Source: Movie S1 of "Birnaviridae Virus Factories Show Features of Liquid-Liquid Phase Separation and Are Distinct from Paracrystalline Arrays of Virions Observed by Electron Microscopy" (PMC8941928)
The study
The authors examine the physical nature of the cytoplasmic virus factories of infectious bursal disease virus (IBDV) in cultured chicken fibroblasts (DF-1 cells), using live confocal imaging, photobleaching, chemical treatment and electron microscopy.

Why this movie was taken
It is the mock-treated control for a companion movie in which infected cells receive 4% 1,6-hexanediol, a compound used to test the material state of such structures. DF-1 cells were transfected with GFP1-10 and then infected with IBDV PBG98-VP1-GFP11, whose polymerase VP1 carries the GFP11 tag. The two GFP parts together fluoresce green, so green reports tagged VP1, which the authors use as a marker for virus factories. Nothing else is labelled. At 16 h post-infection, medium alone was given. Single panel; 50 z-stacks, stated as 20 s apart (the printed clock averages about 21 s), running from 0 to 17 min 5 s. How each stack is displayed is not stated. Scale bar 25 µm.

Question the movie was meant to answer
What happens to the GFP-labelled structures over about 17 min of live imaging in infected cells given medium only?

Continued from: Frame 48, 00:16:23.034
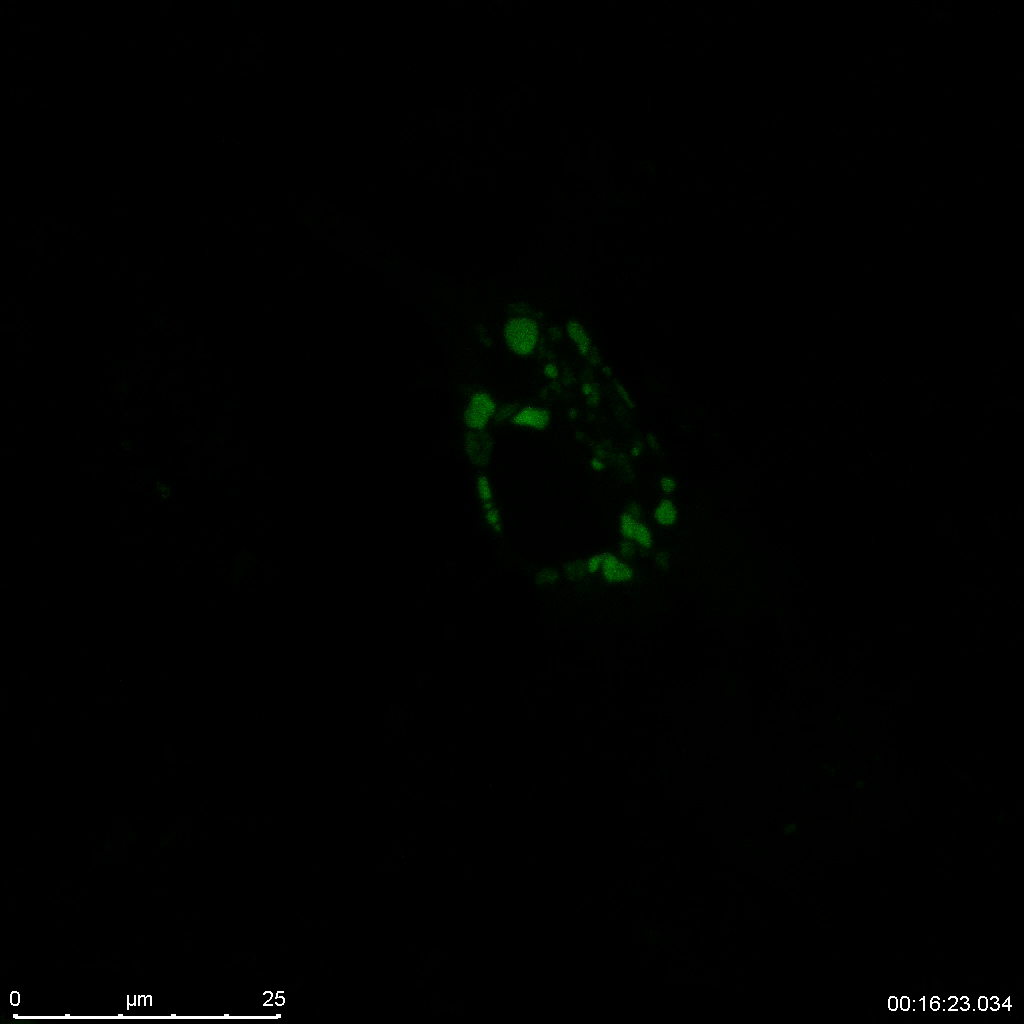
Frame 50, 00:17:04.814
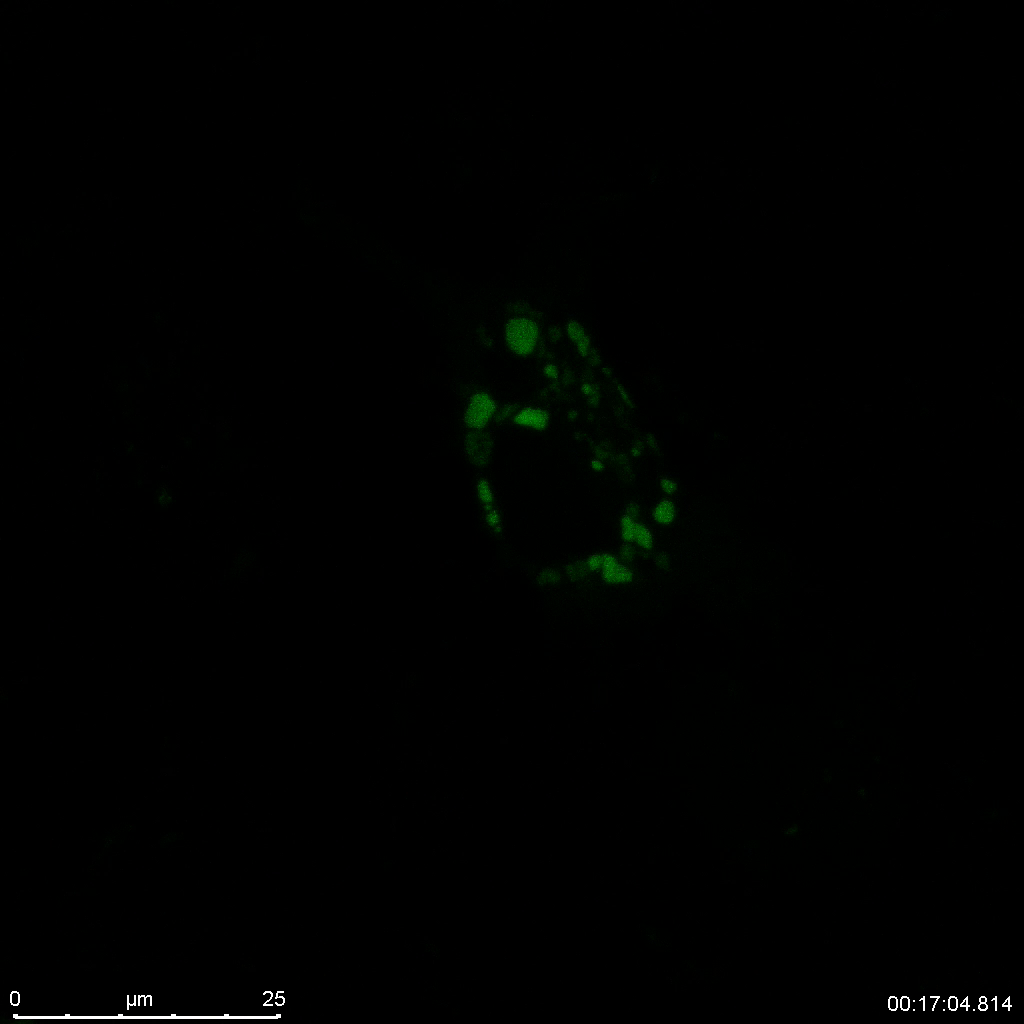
The large factory below the nucleus ends the movie still in one piece. Over these last 42 s its cleft becomes a little shallower and the raised lobe sits closer against the main body, leaving a stepped outline. This supports partial relaxation over fission, although a small tilt could also hide the cleft. The neighbouring wedge keeps its waist, its two lobes still joined. Out toward the cell edge, a factory to the right of the nucleus becomes rounder, so rounding and persistent indentation occur side by side. The small bodies along the left nuclear edge remain distinguishable.

Over 17 min in medium, then, this cell keeps VP1 concentrated in persistent factories that bend, indent and sometimes round up. No large one clearly fuses, divides or dissolves; only the small thread probably splits, into a bead and a rod. Imaging and medium alone therefore dim the factories but do not disperse them, the baseline the hexanediol test needs. Their deformability fits a viscous liquid or soft gel, but this control cannot decide between them.

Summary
IBDV concentrates its polymerase, VP1, in cytoplasmic factories. Other work shows that VP3 coats the double-stranded RNA genome there and VP1 associates with it (PMC10218678, PMC3907549). At 16 h post-infection, one chicken fibroblast carries large VP1 bodies of about 2–4.5 µm and many smaller ones around a presumed nucleus.

Over 17 min these factories persist but keep changing shape. By about 3.5 min a small rod has largely become a thread, which reaches about 4 µm. Its neck then fades until about 10.5 min, leaving a bead and a rod that stay apart. By 6.6 min a notched factory right of the nucleus fills its notch. From about 13 min the large factory below the nucleus becomes indented, nearly pinches at about 15 min, then partly relaxes by 17 min, while its neighbour gains a waist. The topmost factory changes from angular to nearly round by about 14 min and stays so.

Most factories drift together by 1–2 µm. The left perinuclear row also slides along the nucleus by about 1.3 µm between 9 and 14 min, suggesting local cell-shape change. Surface tension probably competes with forces from organelles or cytoskeleton.

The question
In medium alone, the VP1 factories persist, shift slightly and change shape; none of the large ones clearly fuses, divides or dissolves. Comparing 0, 9:04 and 17:05 shows the same large bodies in the same order. The 13:57 and 17:05 frames show indentation and partial relaxation in the factory below the nucleus. Only the thin thread probably divides.

Bright factories lose nearly half their signal, gradually, probably mostly by bleaching, and the cytoplasm between them does not brighten. In the companion hexanediol movie, factories instead lose nearly all signal between about 8.7 and 10.1 min, a collapse absent here. The movie clearly answers the question for this cell and period. It only partly answers it for infected cells generally, because one cell is well labelled. It cannot by itself distinguish a viscous liquid from a soft gel.

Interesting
First, the topmost factory, away from the nucleus, rounds and stays round, whereas several perinuclear ones remain angular or indented. Nuclear crowding may stop fluid bodies from rounding. Confidence is moderate, since tilt could contribute. Label nucleus, membranes and cytoskeleton, then disrupt actin or microtubules and measure roundness in three dimensions.

Second, dim bodies sit close to bright ones, notably below the factory at the nucleus's upper left. They stay dimmer for 17 min but lose only about 20–35% of their signal, against 45–50% in the bright bodies. Slow movement of VP1 from bright to dim bodies could do this, as could a small focus change. Confidence is low. Full z-stacks, VP3 and RNA labelling, and photobleaching of one neighbour would test this.

Third, the thread lies along the cell's long side, beads, and leaves two pieces in line. It may be a liquid strand drawn out along a filament or membrane until it pinches; factory edges have been seen beside microtubules and actin, and fission in live cells (PMC10218678). Confidence is moderate for the split, since an unresolved bridge may remain, and low for its cause. Faster volumetric imaging with tubulin, actin and endosome markers would test it.

